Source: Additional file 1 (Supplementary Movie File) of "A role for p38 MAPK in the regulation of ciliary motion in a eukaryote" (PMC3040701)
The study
The authors work on miracidia, the free-living larvae of the parasitic flatworm Schistosoma mansoni, which are covered with motile cilia. They use drugs acting on the kinase p38 MAPK and ask whether it has any part in ciliary motion.

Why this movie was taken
It gives example recordings from the swimming assay. Freshly hatched miracidia (Belo Horizonte strain) were placed in a spread 200 µl droplet of spring water in a Petri dish at 27°C, under constant light, and filmed with a dissecting microscope and video camera. There is no fluorescent marker. Example clips are combined in one file: spring water alone (control); SB 203580 (p38 MAPK inhibitor, 1 µM), 60 min; anisomycin (p38 MAPK activator, 20 µM), 30 min; anisomycin, 60 min; and anisomycin for 60 min followed by SB 203580 (1 µM) for 20 min. Text in the frames labels at least the last of these; the order of the others is not certain. These times are treatment durations, not clip lengths. Frame interval and scale are not stated.

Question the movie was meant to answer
How do miracidia move under each treatment, and does their movement differ between treatments?

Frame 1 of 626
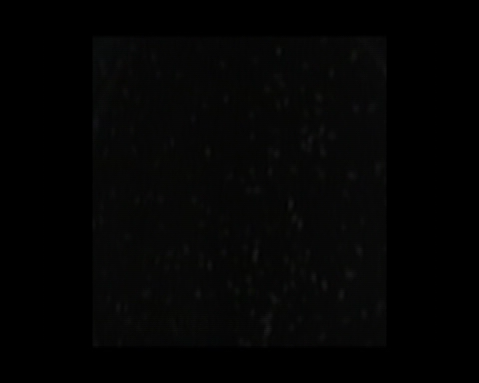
Each bright, elongated body is probably a single miracidium, a larva known to be roughly 0.15 mm long, seen by the light it scatters. The miracidium does not feed. It lives for hours on stored glycogen, during which it must find and penetrate a freshwater snail. Plates of ciliated epidermal cells cover its surface, and in their cilia dynein motors slide the axonemal microtubules so that coordinated beating drives the larva forward, while its nervous system and body-wall muscles help it steer and turn. Individual cilia are far too small to see here, so swimming serves as the readout of their beating.

The experiment asks whether p38 MAPK signalling tunes that motor. SB 203580 blocks the kinase and anisomycin activates it, though anisomycin also inhibits protein synthesis and activates JNK, so the inhibitor added after it is a useful test of whether p38 is responsible.

At this moment, many larvae are spread through the droplet, mostly as separate bodies with a few close groups, so they have not gathered in one place. Many share a similar long axis, which could reflect a common heading or motion and video blur. One frame cannot show whether they are swimming, and no legible label identifies the treatment.

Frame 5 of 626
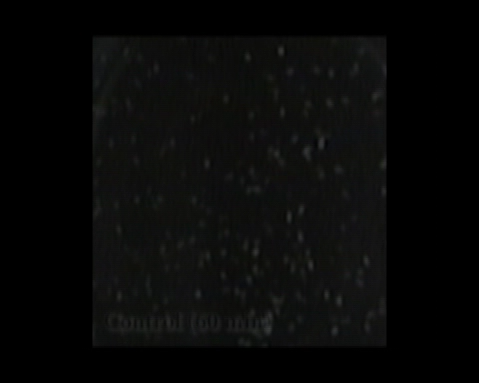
Control miracidia are swimming independently, which shows that their cilia generate thrust without any drug. The label now reads "Control (60 min)", so this is the spring-water baseline. In the lower half of the droplet, two neighbours pass each other in opposite directions while a third beside them advances about a body length. Flow or camera drift would carry neighbours together, so the larvae are propelling themselves. Their smooth, short paths fit sustained ciliary beating with little turning over these few frames, though beat frequency cannot be read from them.

Several other bodies stay in place, including a close pair near the centre. They may be resting or attached larvae, or egg remains that never swim, so control motility is not uniform.

The opposing headings correct my earlier idea of a shared direction: still bodies are elongated the same way, so the common axis is probably largely an imaging effect. The overall brightening is the clip fading in, not a change in the larvae.

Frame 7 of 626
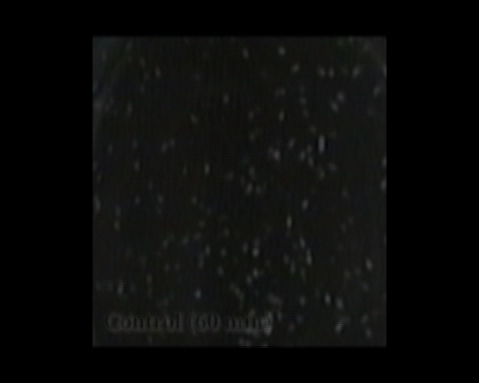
Control miracidia keep swimming on independent headings, so ciliary thrust is persistent rather than a brief burst. The two neighbours that passed each other in the lower half have moved further apart along the same opposite courses, and the third beside them is still advancing. In the upper right, two larvae draw toward each other by similar small steps. Below them, a compact group now resolves into about three bodies, probably overlapping swimmers that have separated. Most movers covered only a fraction of a body length, as expected over two frames, so turning and speed cannot yet be judged.

The brightest body stays in place but looks longer. Miracidia can stretch with their body-wall muscles, but a second larva overlapping it, or blur, would look the same. The central pair also remains in place, which fits resting or attached larvae or inert egg remains.

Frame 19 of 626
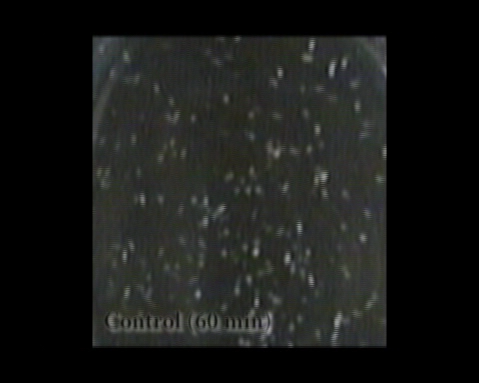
Control miracidia keep swimming without pause, and neighbours mix as they meet, pass and separate. The two larvae closing on each other in the upper right have passed and moved several body lengths apart. The long bright body has resolved into two bodies: one lags while the other travels down the droplet to meet others in a brief cluster. I therefore correct my muscle-stretch suggestion: that body was most likely two overlapping larvae. These encounters look like chance crossings of independent paths, with no sign of attraction or lasting aggregation. Such steady travel needs continued, coordinated ciliary beating, presumably powered by ATP from stored glycogen.

A substantial minority, including the central pair and several scattered bodies, has not moved over twelve frames. Longer observation makes a momentary pause less likely, but cannot tell resting larvae from inert egg remains. The apparent rise in number comes from the clip brightening, not from hatching.

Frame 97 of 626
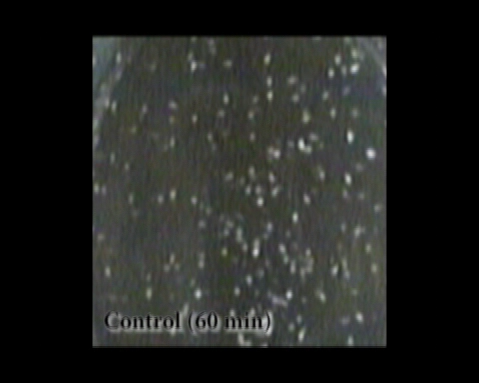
Control miracidia are still swimming throughout the interval, so untreated ciliary beating is sustained with no sign of slowing. Swimmers that can be followed step by step advance about a third of a body length per frame along almost straight paths, with no shared heading, so thrust is steady and steering slight. The arrangement of swimmers is remade again and again. In the upper right, several larvae meet in a loose knot that soon disperses, and others pass close to the central pair and leave. Crossings therefore still end without lasting aggregation.

The central pair and several scattered bodies, including a bright one in the lower left, have held their places across about 78 more frames while swimmers streamed around them. Inert egg remains or non-swimming larvae now seem likelier than brief rests.

Swimmers stay spread across the whole field. The left looks emptier mainly because fewer still bodies lie there, so there is no sign of larvae gathering toward light, to which miracidia are known to respond. This vigorous swimming is the baseline for the drug clips. It does not show whether the larvae's own p38 activity contributes.

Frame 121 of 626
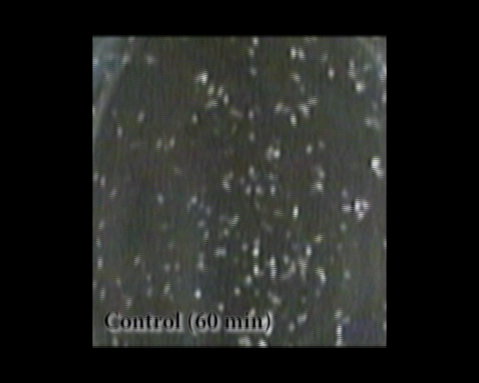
Control miracidia keep cruising, and one can be followed through the whole interval. It leaves the loose knot beside the central pair and heads down the droplet in nearly straight, roughly equal steps, covering several body lengths. Such even progress fits ciliary plates beating in a sustained, coordinated rhythm, with little steering by the body-wall muscles. The knot itself disperses within a few frames, so it was another brief crossing. The bright groups near the right edge at the end are probably similar encounters, exaggerated by interlacing, which splits moving bodies into combed doubles.

The central pair, a trio just below it and the bright lower-left body hold their places as swimmers pass. Their stillness again argues that flow or drift does not carry the swimmers. Swimmers cross the left side nearly as often as the rest, so there is still no sign of a light response.

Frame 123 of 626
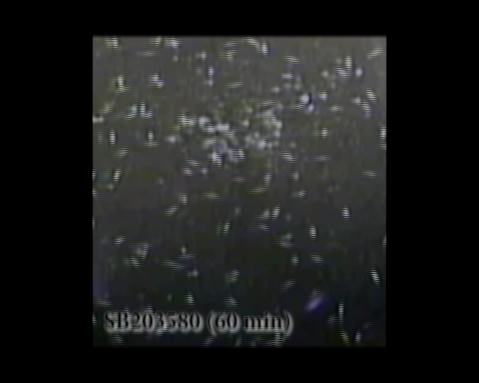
The larvae are now a separate group that has spent 60 min in SB 203580, so the switch between these frames is a change of clip, not control animals responding to drug. SB 203580 blocks p38 MAPK. If the kinase normally restrains ciliary beating, these larvae should swim faster than controls; if it supports beating, they should slow; if neither, they should match.

One frame cannot decide this. Most larvae are dispersed and point in many directions, and many bodies are combed or streaked. Interlaced video does this to moving objects, so some larvae are probably swimming and the drug has not simply paralysed them, but that is no measure of speed.

A dense patch of bodies in the upper centre has no counterpart in the control. It could be larvae gathering, slow or inert bodies, egg remains, or chance crossings. Whether its members move apart will separate these. Differences in lighting prevent comparing larval numbers between clips.

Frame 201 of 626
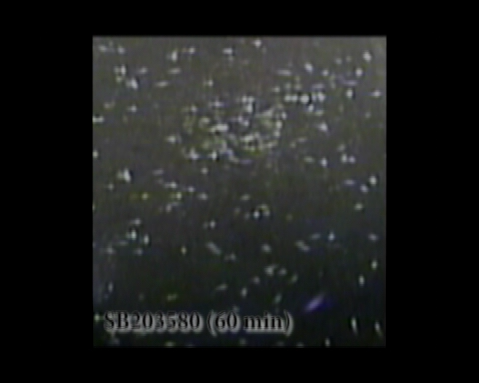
The larvae kept in SB 203580 for 60 min are still swimming throughout the interval, so blocking p38 MAPK has not stopped the ciliary motor. Swimmers followed step by step advance about 0.4 body length per frame along nearly straight paths, against about a third in the control, while fixed bodies stay put, which argues for self-propulsion rather than drift. The dynein-driven beat therefore probably does not depend on ongoing p38 activity, assuming the inhibitor reached and blocked the parasite's kinase. These larvae are if anything somewhat faster than controls, as expected if basal p38 slightly restrains the beat. However, one clip of each at unstated scale cannot establish a gain this small. The compact, less streaked bodies at the end probably reflect video field blending, because larvae keep advancing through those frames.

The dense patch in the upper centre keeps its place and its ring-like right-hand part, while swimmers cross or skirt it. This makes a persistent core of egg remains, debris or non-swimming larvae likelier than a chance crossing. Some swimmers may also linger there. The bright round body to its right also stays fixed, with a small companion.

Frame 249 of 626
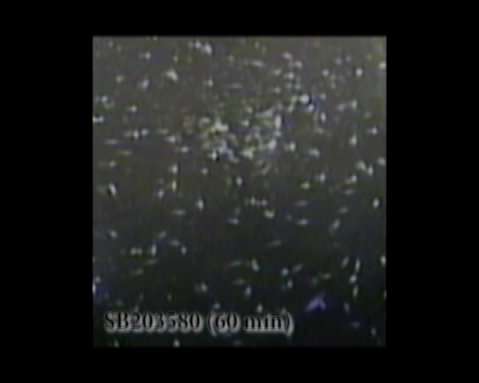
The larvae in SB 203580 go on swimming with no sign of tiring late in the clip, so their cilia keep working together under the inhibitor. Tracked swimmers still advance about 0.4 body length per frame, on mixed headings, as they did earlier in the clip, and the combed outlines of moving bodies return twice. This supports reading the earlier compact shapes as field blending rather than a halt.

The bright round body and its small companion act as a fixed landmark. The larvae lined up beside it have gone by the next sampled moment, and others later come close and are replaced in turn, so swimmers appear to pass without attaching. The dense patch likewise keeps its core while bodies along its edge change, which fits non-swimming material with larvae passing through or briefly lingering.

Sustained motility is therefore clear, with no slowing relative to control. A genuine increase in beat frequency is not shown, because cilia are unresolved and a difference between two clips could also come from scale, batch or larval age.

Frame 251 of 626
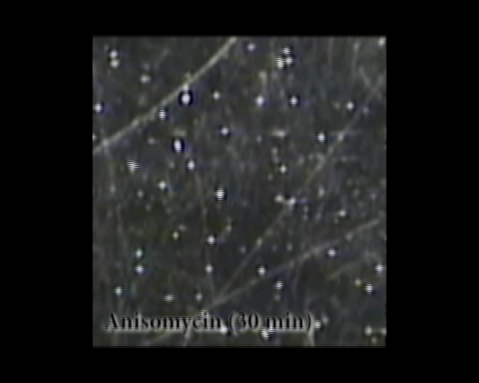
The larvae are now a third group, given anisomycin for 30 min, so the sparser, more compact bodies come from a change of clip and are not SB 203580 larvae responding to a new drug. Anisomycin should activate p38 MAPK. If active p38 restrains the ciliary motor, these larvae should swim more slowly or stop; if it supports beating, they should match or outpace controls.

Most larvae look like short, well-defined bodies rather than streaks, and only a few, such as one on the left, have combed edges. That would fit slow or still animals, and perhaps larvae shortened by their body-wall muscles, but field blending gave compact shapes in swimming larvae earlier, so a single frame cannot show that beating has slowed.

The long pale lines are probably scratches in the dish; they will serve as fixed landmarks for judging whether larvae move. Fewer bodies here need not mean that larvae died.

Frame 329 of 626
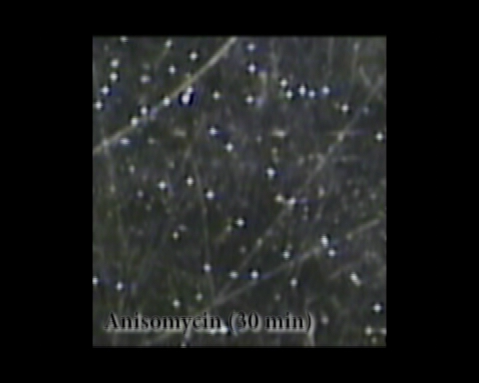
Most moving larvae given anisomycin for 30 min are now creeping rather than cruising, which fits cilia that deliver much less thrust. Followed step by step, they typically advance only about a tenth of a body length per frame, against about a third in control. Near the centre, one edges sideways by about a body length over the whole interval and another moves downward by about two. Their differing directions and the stationary scratches argue against drift.

Steering also looks altered in some. A larva just above the converging scratches goes round about three-quarters of a loop only some one and a half body lengths wide, and others bend their courses, whereas controls ran almost straight. Uneven thrust between ciliary plates, or a bias in nerve or muscle steering, could cause this.

The ciliary motor is not shut off everywhere: several larvae travel five to ten body lengths, and newcomers gather loosely in the upper right. Many other bodies never move and may be inert.

Active p38 probably lowers beat frequency or coordination, perhaps by phosphorylating axonemal proteins. Blocked protein synthesis or JNK activation could do the same. The comparison also assumes equal scale and playback speed.

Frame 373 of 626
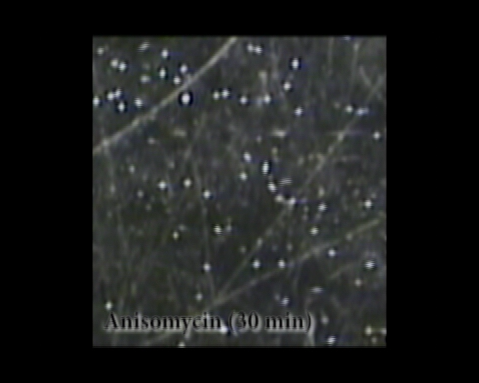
Larvae given anisomycin for 30 min are a mixed population: many still swim purposefully while others hardly move, so p38 activation has not shut the ciliary motor down. Near the centre, one larva starts slowly and then speeds up, meeting two neighbours from above and to the right; the knot loosens again by the end, so they are not sticking together. Another climbs from the lower right toward and past a fixed pair of bodies, and the upper-left group is completely rearranged.

Even so, these movers remain slower than controls. The fastest larvae cover about a fifth to a quarter of a body length per frame, against about a third for a typical control, and the slower ones only move a body length or two in the whole interval. The larva near the converging scratches completes its small loop and keeps circling, so it is active but makes no headway.

The bright body beside the large scratch stays fixed, and two left of centre shift only slightly, so they may be slowed larvae or inert material. If active p38 restrains beating, its effect at 30 min is probably partial or uneven. The 60 min clip should show whether slowing deepens with exposure.

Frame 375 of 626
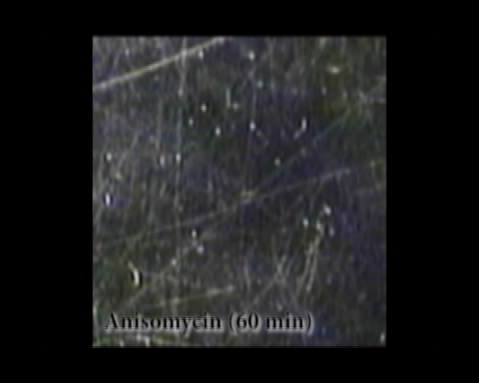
The larvae are now shown after 60 min in anisomycin, so this is a new clip and the change in their arrangement is not a sudden response. The long scratch and the converging pair below it recur in shifted positions, which suggests the same dish re-framed, and perhaps the same larvae half an hour later.

If p38 activation progressively restrains the ciliary motor, these larvae should now hold their places against the scratches more than the 30 min group did. One frame cannot test that. Most appear as small, compact bodies, which would fit weak swimming, but swimming larvae have looked compact before.

Fewer larvae stand out, perhaps because of the new field, focus or lighting, so this is not evidence of death. The small cluster on the right will show whether neighbours still separate. The curved body at lower left could be a bent larva or debris.

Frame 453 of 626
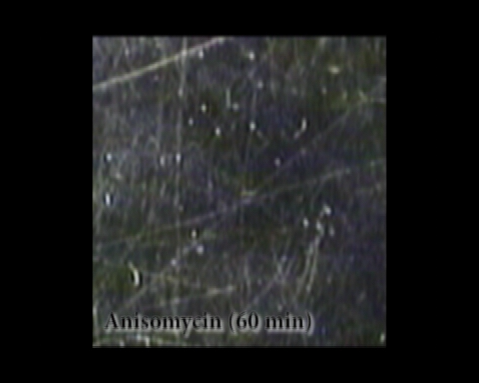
After 60 min in anisomycin the larvae have stopped swimming: no body visibly changes place against the scratches over about 78 frames, an interval in which control larvae rearranged completely. The cluster on the right keeps its spacing, and the curved body neither straightens nor moves, so I still cannot tell whether it is a larva. Background video noise keeps changing, so this is probably not a frozen picture.

Together with the mixed behaviour at 30 min, this suggests that the loss of thrust deepens with exposure. Sustained p38 activity probably restrains the ciliary motor, perhaps through phosphorylation of axonemal or regulatory proteins, until cilia stop or beat too weakly to propel the larva. No bending is visible either, so muscle or nervous activity may also be depressed, though small contractions would be missed.

Death, blocked protein synthesis or JNK activation would look the same, and some bodies may be inert. Recovery with SB 203580 would argue against death and for p38.

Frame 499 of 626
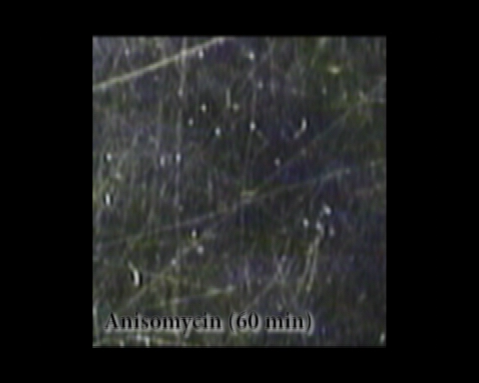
The larvae remain immobile after 60 min in anisomycin: no body moves against the scratches, the cluster on the right keeps its spacing, and no swimmer enters the field. This extends the stillness to about 124 frames of this clip, so the larvae are not simply pausing between bouts of swimming. Even if some bodies are inert debris, the lack of any swimmer suggests that thrust has been lost across the visible population, unlike the uneven effect at 30 min.

The larvae probably now rest on the dish bottom, since they look about as sharp as its scratches and do not drift. A larva slightly denser than water would sink once its cilia stopped. Weak or uncoordinated beating against the plastic could still go unseen, so the movie shows lost propulsion rather than proven ciliary arrest. It still cannot separate p38-driven inhibition from toxicity or anisomycin's other effects.

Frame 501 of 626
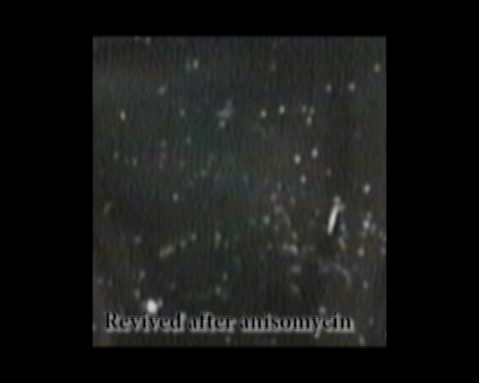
The larvae are now the rescue group, which by the file's description spent 60 min in anisomycin and then 20 min in SB 203580. This is a new clip, so the changed arrangement is not recovery caught in progress. The label says "Revived", but that is the authors' reading, and one frame cannot show swimming.

The test is a strong one. If active p38 is what holds the ciliary motor back, blocking it should let phosphatases reset its targets and thrust return within minutes. SB 203580 should not restore protein synthesis, so recovery would argue against death or lost synthesis as the cause of the arrest. Spontaneous recovery with time would still need a control without the inhibitor.

Many small bodies are scattered, mostly compact and some faintly doubled, which is compatible with either swimming or rest. The bright rod on the right and the round body at lower left are probably debris, and may serve as landmarks for judging movement.

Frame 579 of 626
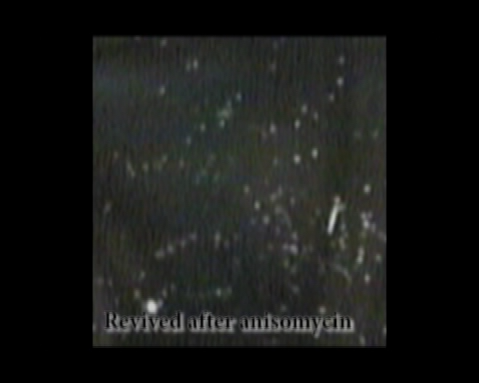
Some of the larvae are swimming after 20 min in SB 203580, so anisomycin's arrest is probably reversible and not death. The best swimmers travel about seven to eight body lengths on gently curving paths: one crosses the left of the field toward the centre, one passes above the rod toward the edge, one sweeps from below the rod to the right, and others descend through the lower centre. Near the upper centre, two slower neighbours glide steadily apart, covering about three to four body lengths each. These different headings past the stationary rod and round body argue against uniform drift.

Recovery looks partial. Even the sustained swimmers advance only about a tenth to a sixth of a body length per frame, against about a third in control, if scale and playback match. The bright central pair and most other traceable bodies hold their places, as unrecovered larvae or inert material.

Blocking p38 probably lets phosphatases reverse phosphorylation that restrains the dynein motors, restoring weak but sustained beating. This favours p38 over lost protein synthesis, but spontaneous recovery, an incompletely arrested batch or inhibitor off-targets remain possible.

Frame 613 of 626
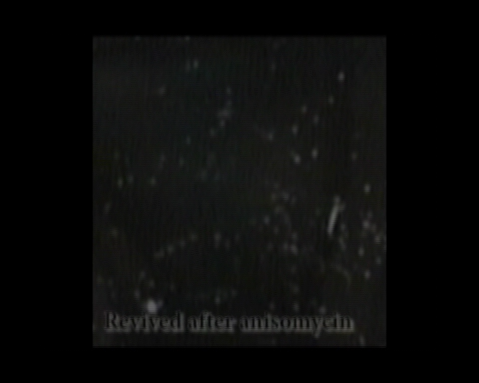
Several larvae in the rescue group keep swimming, so their cilia again deliver sustained, directed thrust after p38 is blocked. One at the upper right heads steadily out of the field, and another in the lower centre descends about five body lengths past fixed neighbours. Beside the rod, a touching pair separates: one member leaves toward the edge, while the other stays nearly in place. Left-hand larvae also move downward.

Their courses are steady, but thrust has not returned to the control level. The best swimmers cover four to five body lengths in about 23 to 34 frames, or a sixth to a fifth of a body length per frame, against about a third in control, if scale and playback match. Recovery also seems uneven among larvae, since many bodies, including the central pair and the lower-left row, remain still.

Perhaps larvae differ in drug uptake or in how fast phosphatases reset their ciliary proteins. The sequence supports p38 restraining motility, but without an inhibitor-free recovery control it is not proof. The final dimming is a fade-out.

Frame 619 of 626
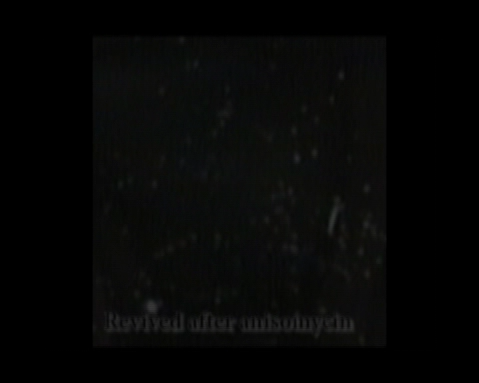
A minority of the rescued larvae are still swimming as the clip fades out, so the propulsion regained after SB 203580 lasts to the end of the visible recording. One larva near the right edge moves inward and up by about a body length toward the bodies beside the rod, another above the rod shifts left by roughly half to one, and a left-hand larva edges downward. A further body appears at the upper edge, probably a swimmer entering. The rod and round body stay fixed, so these differing headings again fit ciliary thrust rather than drift.

Most other traceable bodies, including the central pair and the lower-left row, hold their places, though six frames are too few to call them unrecovered. Faint bodies are lost to the fade, not to larvae stopping or leaving. This adds persistence but no new mechanism: uneven, reversible arrest fits p38 restraining the ciliary motor, with spontaneous recovery still untested here.

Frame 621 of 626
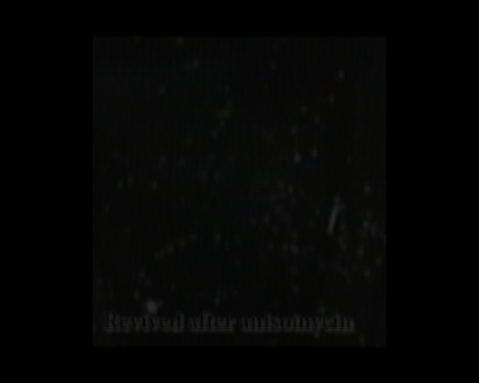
The rescued larvae show no clear change over these two frames. The brighter bodies around the rod and near the right edge keep their places to within a fraction of a body length, as do the lower-left row and the central pair. At most, the body at the upper edge edges slightly left, which fits my suggestion of a slow swimmer there but is close to the limit of what the picture can resolve.

This stillness does not mean that the arrest has returned. Even the best swimmers I followed earlier would cover only a fraction of a body length in so short a time. Faint bodies are still present through the fade-out, which supports the view that larvae have not been leaving the field in large numbers. The evidence for partial recovery of ciliary thrust after p38 inhibition therefore stands as before, neither strengthened nor weakened.

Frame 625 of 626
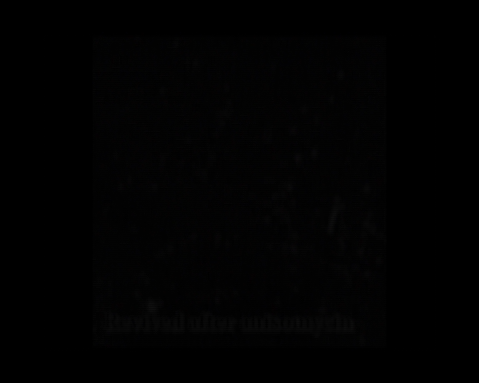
At least one rescued larva is still under way in the last visible frames. The body at the upper edge keeps stepping left and slightly downward, by roughly half a body length to one in total, while the rod, the round body and the central pair stay in place. This strengthens my tentative reading of it as a slow swimmer, since camera drift would have shifted its neighbours too. Most other traceable larvae, including the lower-left row, show no clear displacement, but four frames are too few to call them arrested, and faint bodies are being lost to the fade-out.

The movie therefore ends with recovery still partial. Larvae swam in control and SB 203580, were mixed after 30 min of anisomycin, immobile after 60 min, and partly motile again once p38 was blocked. That fits p38 restraining ciliary thrust reversibly, although beating and kinase activity were never seen directly and spontaneous recovery was not tested here.

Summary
Miracidia swim by coordinated beating of the cilia on their epidermal plates, driven by dynein and steered by nerves and body-wall muscle. The cilia are unresolved here, so net travel is the readout. Times are frame numbers, because the frame interval is unknown.

Control larvae (1–121) cruised almost straight on independent headings, at about a third of a body length per frame, passing neighbours without lasting aggregation. Larvae in SB 203580 for 60 min (123–249) also kept swimming, at about 0.4 body length per frame. After 30 min in anisomycin (251–373) the population was mixed: moving larvae typically managed about a tenth of a body length per frame, the fastest about a fifth to a quarter, at least one circled in place, and many bodies stayed still. After 60 min (375–499) no body visibly moved against the dish scratches. In the clip described as SB 203580 added after anisomycin (501–625), some larvae swam steadily, the best at about a sixth to a fifth of a body length per frame, roughly half the control pace, while most traceable bodies stayed still.

These are separate clips, not one population followed throughout. The pattern fits active p38 restraining the ciliary motor reversibly, probably through phosphorylation of axonemal or regulatory proteins.

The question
The movie answers partly. It clearly shows that movement differs between treatments: fast, straight swimming in control (1–121) and SB 203580 (123–249), slowed and mixed movement after 30 min of anisomycin (251–373), immobility after 60 min (375–499), and partial return of swimming in the rescue clip (501–625). The speed comparison assumes equal scale and playback. Body size is similar in all clips and they share one video cadence, but neither scale nor timing is stated.

It does not establish that SB 203580 alone speeds larvae up: they moved somewhat faster than controls, but this is one clip of each. Nor does it show that p38 is the cause: kinase activity and ciliary beating were not seen, and anisomycin has other effects. Rescue favours p38 over death, but there is no inhibitor-free recovery clip.

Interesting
1. Larvae respond unevenly, both at 30 min in anisomycin and during rescue, when only about a quarter of traceable bodies moved more than a body length. They may differ in drug uptake, age or phosphatase activity. I am fairly sure of the unevenness, less so of its extent, since some still bodies may be inert. Tracking identified larvae through treatment and washout, then staining each for phospho-p38, would test this.

2. At 30 min in anisomycin one larva circled in a loop about one and a half body lengths wide, and others curved more than controls. The drug may therefore unbalance thrust between ciliary plates, or bias steering, before propulsion fails. The circling is clear, but it is one larva. Arrested larvae at 60 min showed no visible bending, so muscle or nerve could also be affected, with low confidence at this scale. High-speed imaging of cilia and body wall together would separate these effects.

3. A minority of bodies never moved in the control, even as swimmers streamed past. They could be egg remains, dead larvae or a resting state. Their stillness is clear, their identity is not. Viability staining, or a light or snail-water stimulus, would distinguish them and correct the motile fraction.

